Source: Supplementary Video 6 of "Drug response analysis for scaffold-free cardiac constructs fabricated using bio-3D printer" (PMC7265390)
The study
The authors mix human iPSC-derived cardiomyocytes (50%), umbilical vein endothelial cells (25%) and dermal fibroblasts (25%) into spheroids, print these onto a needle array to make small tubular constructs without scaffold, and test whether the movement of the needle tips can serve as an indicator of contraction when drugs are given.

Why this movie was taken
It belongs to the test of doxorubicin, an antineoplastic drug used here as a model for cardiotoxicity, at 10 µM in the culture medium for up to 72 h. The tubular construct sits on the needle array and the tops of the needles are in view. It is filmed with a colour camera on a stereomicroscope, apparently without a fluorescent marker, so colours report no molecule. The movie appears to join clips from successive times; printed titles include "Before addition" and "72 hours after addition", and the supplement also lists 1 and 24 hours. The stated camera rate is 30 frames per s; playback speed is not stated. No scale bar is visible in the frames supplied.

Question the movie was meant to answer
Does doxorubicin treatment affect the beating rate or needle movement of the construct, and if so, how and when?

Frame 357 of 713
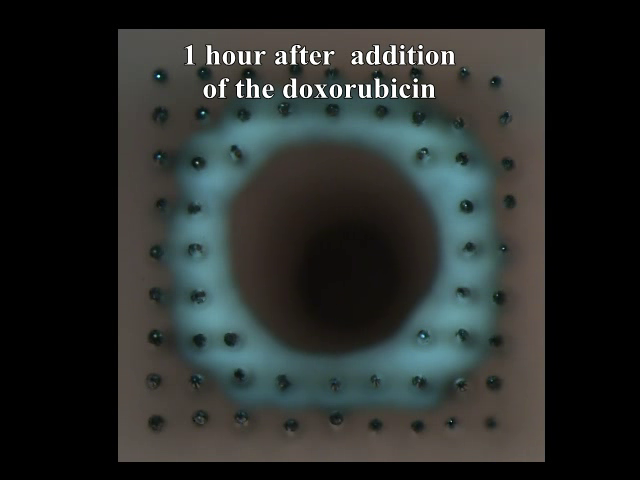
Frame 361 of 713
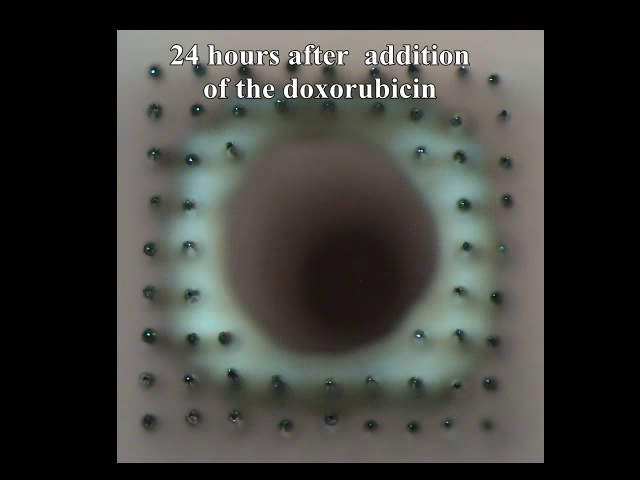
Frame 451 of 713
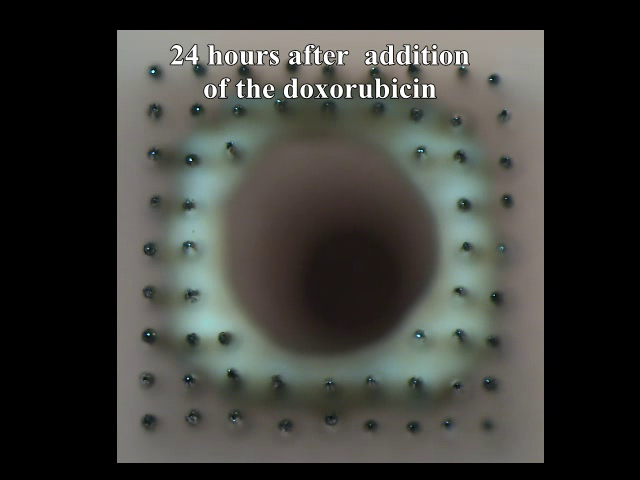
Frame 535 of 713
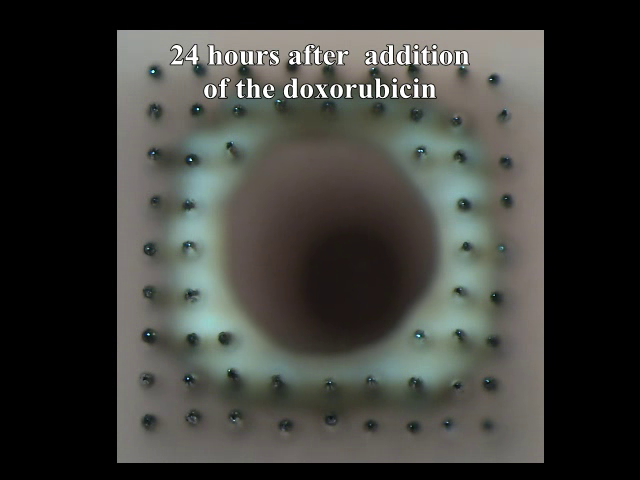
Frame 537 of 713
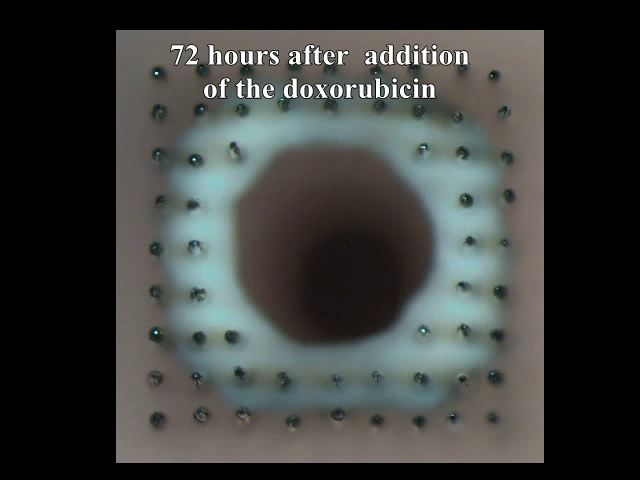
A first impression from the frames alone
Contraction nearly lost while the ring keeps a regular, faster rhythm. Seen: four weak beats begin near frames 396, 436, 478 and 518, 40-42 frames apart (about 44 per minute if playback is 30 frames per s). Tip movement is about 15% of the untreated beat, in the same directions and in all four walls. Untreated and 1 h beats come at about 27-29 per minute. Inference: pacemaking and conduction around the ring outlast force, so the damage lies mainly downstream of excitation (calcium release, ATP supply or sarcomeres) or the wall has stiffened. A beat-rate assay alone would read this stage as preserved or even stimulated. Recording temperature is unknown and could explain the rate, though probably not a sevenfold loss of movement.

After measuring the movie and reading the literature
Doxorubicin-treated heart ring beats weakly but faster
In the one ring filmed, a day in doxorubicin left beats that still ran on all four sides, about 1.6 times faster but with about one eighth of the movement; the paper's own figure already plots this, and a warmer recording could explain the faster rate.

What cannot be tested comes first. This is one construct, filmed for about 6 s per time point, with no voltage, calcium, pacing or logged temperature. The cause of the faster rate and the mechanism of the weakness are therefore open.

The observation itself holds. A printed ring of human heart muscle beats at full size before doxorubicin and at 1 h. At 24 h it gives four beats, 40-42 frames apart, with 8-15% of the untreated movement. In 4 of 4 beats, 23-24 of 25 tracked needle tips move in their untreated direction. Ten clean windows between beats show none. Injected motion of 15% is recovered in every clip, so focus and lighting do not make the effect. All walls take part: each correlates with the other three at 0.66-0.85, less tightly than before drug (0.98-0.99), and the top wall rests on four needles. At 30 frames per s the rate rises from about 27 to 44 per minute. At 72 h no beat is measurable.

The loss of movement is a drug effect with high confidence. The paper finds it in three constructs, and its untreated constructs keep full movement at 24 h. Warming from 27 to 37 C changes movement only from 0.69 to 0.64 px, and pacing at 60 per minute leaves most of it.

The higher rate is much less secure. At 37 C the temperature movie shows 41 short beats per minute; at 27 C, 22 long ones. The untreated clip falls between and the 24 h clip near 37 C. The Methods give no temperature for the drug recordings. Untreated intervals in the paper's own control wander 1.6-fold between time points, and untreated baselines in other movies range from 21 to 67 per minute. 

That excitation outlasts force is reasonable only in outline: beats occur, so pacemaking survives. But viability at 24 h is about half of control while troponin T is unchanged, so loss of cells is a likely contributor, and calcium release, ATP, sarcomeres and stiffness cannot be told apart.

The source plots the result: four low beats 1.33 s apart at 24 h against 2.25 s before drug. Its text names the weakening and leaves the rate unmentioned. In monolayers of the same commercial cells, doxorubicin is already reported to lower amplitude and raise rate (PMC7956936), while another study saw arrest from 24 h at 3 uM (PMC10364322). The finding is real but ordinary, and its more interesting half has an uncontrolled temperature behind it.

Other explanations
1. Warmer bath at 24 h sets the rate: about 55% as sole or main cause of rate, under 3% for movement. For: Video 2 gives 21.7 per min and half-width 0.54 s at 27 C, 40.9 per min and 0.28 s at 37 C; the untreated clip lies between and the 24 h clip near 37 C. Recording temperature of drug tests is not in the Methods. Untreated baselines range from about 21 to 67 per min among constructs; Fig. 4e day 7 shows 6 beats per 10 s. Against: movement changes only 0.69 to 0.64 px between 27 and 37 C; weak or faster beats can be short without warming.
2. Faster rate lowers force: under 3% as main cause. Video 1: 60 per min keeps 0.35 of 0.40 px, about 110 per min keeps 0.20 px.
3. Time in culture: under 3% for movement. Untreated trace at 24 h is full size and slower, 3.5 s apart. Its intervals wander from about 2.2 to 3.5 s, the same 1.6-fold range as the rate change claimed here.
4. Stiffer wall or altered needle coupling: about 10% as contributor; unmeasured.
5. Tracking, focus or codec artefact: under 2%.
6. Pure myosin-type force loss with intact cells, as in blebbistatin (Fig. 6f-g, rate kept, movement about half): possible but not separable from cell loss. My coarse tracking of Video 5 found only 0.56 to 0.45 px and 64 to 60 per min (10-14 needles), a weaker loss than plotted.

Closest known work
PMC7265390 (source, opened): plots weak and faster beats at 24 h; rate rise unremarked.
PMC7956936 (nearest other paper, opened in passages): doxorubicin among four anthracyclines, 0-5 uM for 48 h, iCell cardiomyocytes2, impedance. Same: amplitude falls and beating rate rises, same commercial cells. Differs: monolayer, no needles, lower dose, dense sampling. Its figure was not seen, only the text and caption.
PMC10364322 (opened in passages): iCell2 on electrodes; doxorubicin stopped beating in all wells from 24 h at 3 uM. It goes against a general rule that rhythm persists at 24 h.
Jahnke et al., reference 46 of the source, known only as cited in a check, not opened: force and rate of cardiac spheroids both decrease, which goes against a rate rise.
Left as new: at most the same pair in a 3D ring with all four walls followed.

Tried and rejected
First tracker with all dark spots included wall and frame edges and gave false 24 h and 72 h signals; replaced by needles with two agreeing untreated beats. The first null windows overlapped beats; clean windows were then used. A wall test that shared needles was replaced by a leave-one-wall-out test, which lowered r to 0.66-0.85. A 60-frame rhythm at 72 h was rejected as brightness steps. Beat duration as internal thermometer favours a warmer 24 h clip but is not decisive. PMC7645446 had no doxorubicin match. Searches found no nearer 3D case.

